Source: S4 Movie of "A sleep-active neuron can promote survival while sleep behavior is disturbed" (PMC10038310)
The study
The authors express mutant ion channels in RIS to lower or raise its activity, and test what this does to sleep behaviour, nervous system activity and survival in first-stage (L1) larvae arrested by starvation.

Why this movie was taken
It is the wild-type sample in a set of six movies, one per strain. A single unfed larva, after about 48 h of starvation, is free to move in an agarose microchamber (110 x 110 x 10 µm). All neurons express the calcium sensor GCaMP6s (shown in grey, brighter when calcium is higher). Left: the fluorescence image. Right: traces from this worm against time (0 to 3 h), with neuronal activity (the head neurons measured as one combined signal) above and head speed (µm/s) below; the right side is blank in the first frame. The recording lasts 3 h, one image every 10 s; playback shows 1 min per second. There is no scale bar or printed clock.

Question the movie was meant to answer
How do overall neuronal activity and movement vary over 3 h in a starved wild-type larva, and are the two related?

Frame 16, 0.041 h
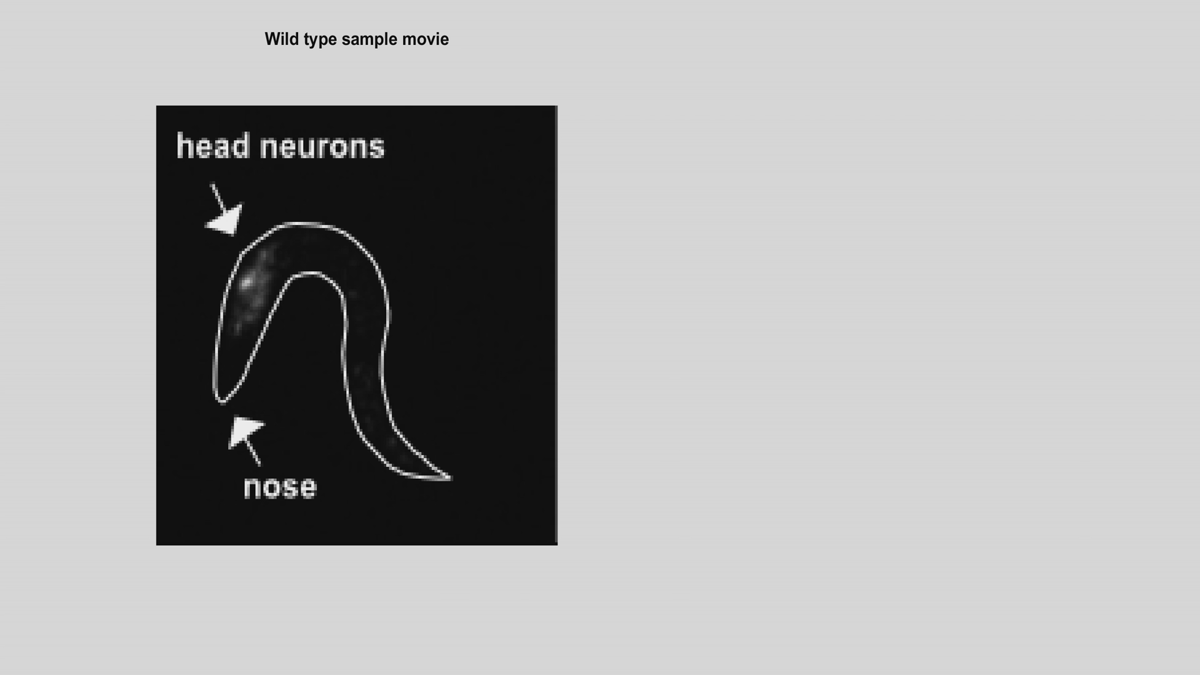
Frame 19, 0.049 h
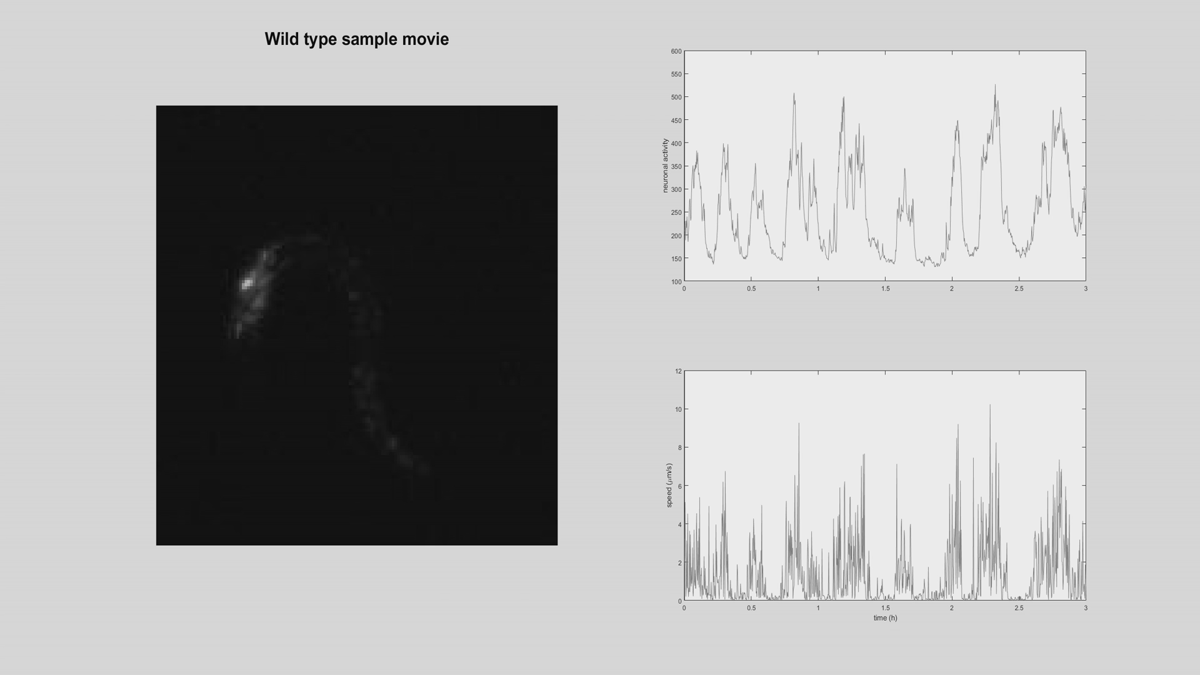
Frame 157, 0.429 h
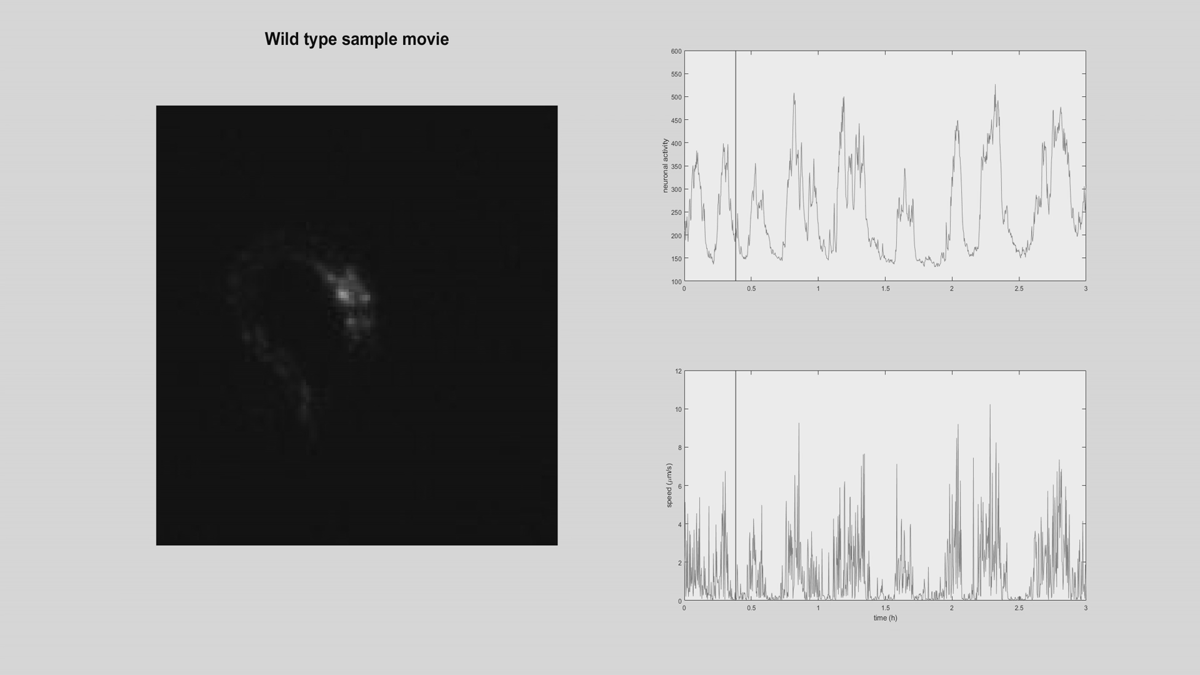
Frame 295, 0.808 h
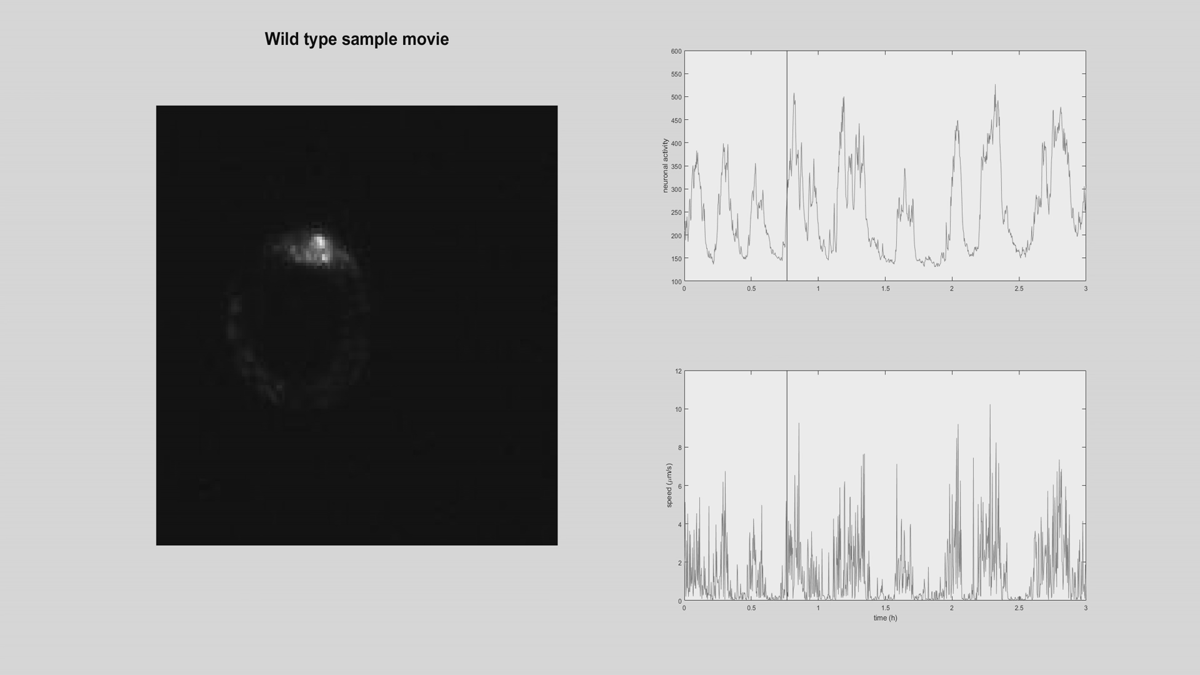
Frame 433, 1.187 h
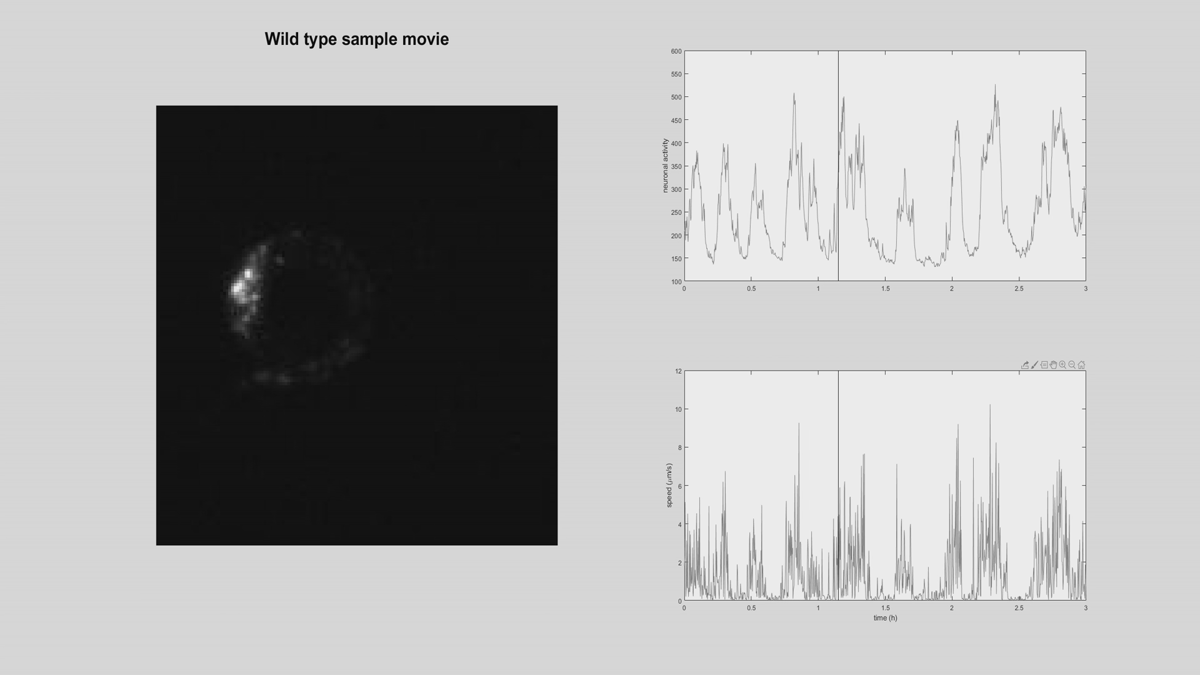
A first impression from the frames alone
Movement restarts before broad head activation. Near marker 0.72 h the larva begins to leave its S-bend while pooled head calcium is still about 150. The sustained climb starts only near 0.75 h. The same order appears near 1.92-1.98 h and 2.58-2.63 h, and my notes count seven of eight wakings. GCaMP6s rises within about a second, so sensor delay cannot explain leads of 40 s to 4 min. A few command and motor neurons may restart the body and then feed arousal back to the head, or a hidden arousing input may reach both. The order is seen; the mechanism is a guess.

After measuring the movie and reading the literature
Starved worm stirs before its head lights up
In three starved young worms the body usually shifts before pooled head-neuron calcium climbs strongly at waking, but in half of 18 wakings a smaller calcium rise came within 20 seconds of the first movement, so the order does not show that the body wakes the brain.

Tests first that are missing or went against the claim. Nothing here blocks muscle, identifies command neurons or sees RIS, so no cause can be tested. No shuffle null was run, and calcium onset was searched only from 40 s before movement. With individual head spots, a clean lead of movement held in 1 of 4 wakings checked.

What is seen: a starved L1 larva alternates between still bouts with dim head neurons and active bouts with bright ones. At the clearest waking the posture is frozen to frame 277 and changes at 279, the tail swings to a new shape by 285, and the pooled head stays at its sleeping level until 283. At the other two named wakings a small head rise comes with the first shift (709) or with the larger movement (949-951).

Across 18 usable wakings in three worms, movement came before a sustained 4-SD calcium rise in 13 and tied in 5; only 9 of 18 led by 40 s or more. In wild type that is 2 of 6. For the large climb (30% of range) it is 6 of 6 wild-type wakings, by 40-260 s. So the reader's '40 s to 4 min' describes the large climb, and the refutation offered, that the lead goes with a sensitive threshold, is met in about half. Three other strains hardly sleep and cannot test it.

My reading is a graded arousal state in which movement needs less drive than pooled calcium shows. Such a state predicts movement first on and last off; in wild type calcium did fall while movement continued at sleep entry (about 7 distinct entries). That also speaks against passive feedback from movement, as do 5 of 14 movements at low calcium that brought no rise. Against my reading, a leaky integral of movement fits calcium better forward than time-reversed in 3 of 3 worms, and the spots at the first waking stayed near baseline through about 40 s of movement. The cause is untested.

The sensor is nuclear-localised, so the argument from fast GCaMP6s kinetics needs correcting, though a delay of minutes from this alone is unlikely.

The paper plots this trace (Fig 6A, S5D) but aligns only to sleep onset and smooths over five minutes to call bouts. The nearest paper opened, Wu 2018 (PMC6264389), shows the fall at sleep onset; only the order at spontaneous waking is left as new. Nichols 2017 could not be read. One worm per strain at 20-s sampling makes this a modest lead.

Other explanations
1) Body-to-brain feedback (about 10%). For: 13 of 18 wakings lead and 0 of 18 trail; better causal fit in 3 of 3 worms. Against: 5 of 14 wild-type movements at low calcium bring no rise; wild-type calcium falls before movement stops; rises while immobile in unc-58gf(weak). The needed test, blocking muscle or sensory feedback, cannot be run here.
2) A hidden input such as RIS release reaching motor circuits first: one possible source of the graded state; RIS is not separable here, untested.
3) Sensor and optics as the whole cause (about 12%): the sensor is nuclear, otIs672 NLS::GCaMP6s, and pooled; it misses neurite calcium and is slower than the cytosolic form, so the reader's 'within about a second' does not strictly apply. A delay of minutes from this alone is unlikely (established knowledge).
4) Sleep twitches that chance to precede waking as the whole cause (about 8%); likely part of wakings 2 and 3.
Plot-marker offset cannot matter, because both quantities come from the same images.

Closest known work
Nearest: PMC6264389 (opened by passages), Wu 2018, same lab, starved L1, pan-neuronal nuclear GCaMP6s: head activity falls as locomotion ceases at sleep onset. What is left as new is only the order at spontaneous waking. PMC6834590 (opened): adult microfluidic sleep, ganglia calcium with movement; correlation, no order. PMC7939084 (opened by passages): twitches in sleep that do not end it, like 5 of 14 movements here; AIB rise precedes the delayed evoked reversal in sleeping adults, i.e. brain before movement, but evoked and one neuron. PMC7053779 (opened by passages): RIS flip-flop with wake-active motor circuits; no order at waking in what was read. PMC10374624 (abstract only): proprioceptive signals from motor neurons to interneurons, so feedback is possible; not sleep. Nichols 2017 (Science) could not be read.

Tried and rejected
The statement in my first draft that calcium trails movement at sleep entry is withdrawn: in wild type calcium falls before movement stops. First-draft medians that included two invalid events are corrected. Whole-body fluorescence as an early motor-neuron signal: wild-type ratio 0.98-1.02 in the first 60 s, too dim to exclude one. Head turn or focus: spots do not dim as a group at waking 1. Registration of bent frames (591-593, 723) is poor (r 0.85-0.89) and unused. Leads of 840 and 360 s to 30% in egl-23gf(weak) reflect failed wakings and are not counted for the claim. In unc-58gf(weak) the larger event set (12 motion onsets) includes several with no calcium rise. Checks returned nothing. Not run: a shuffle null for leads, a longer backward search for calcium onset, and the undecoded odd frames.

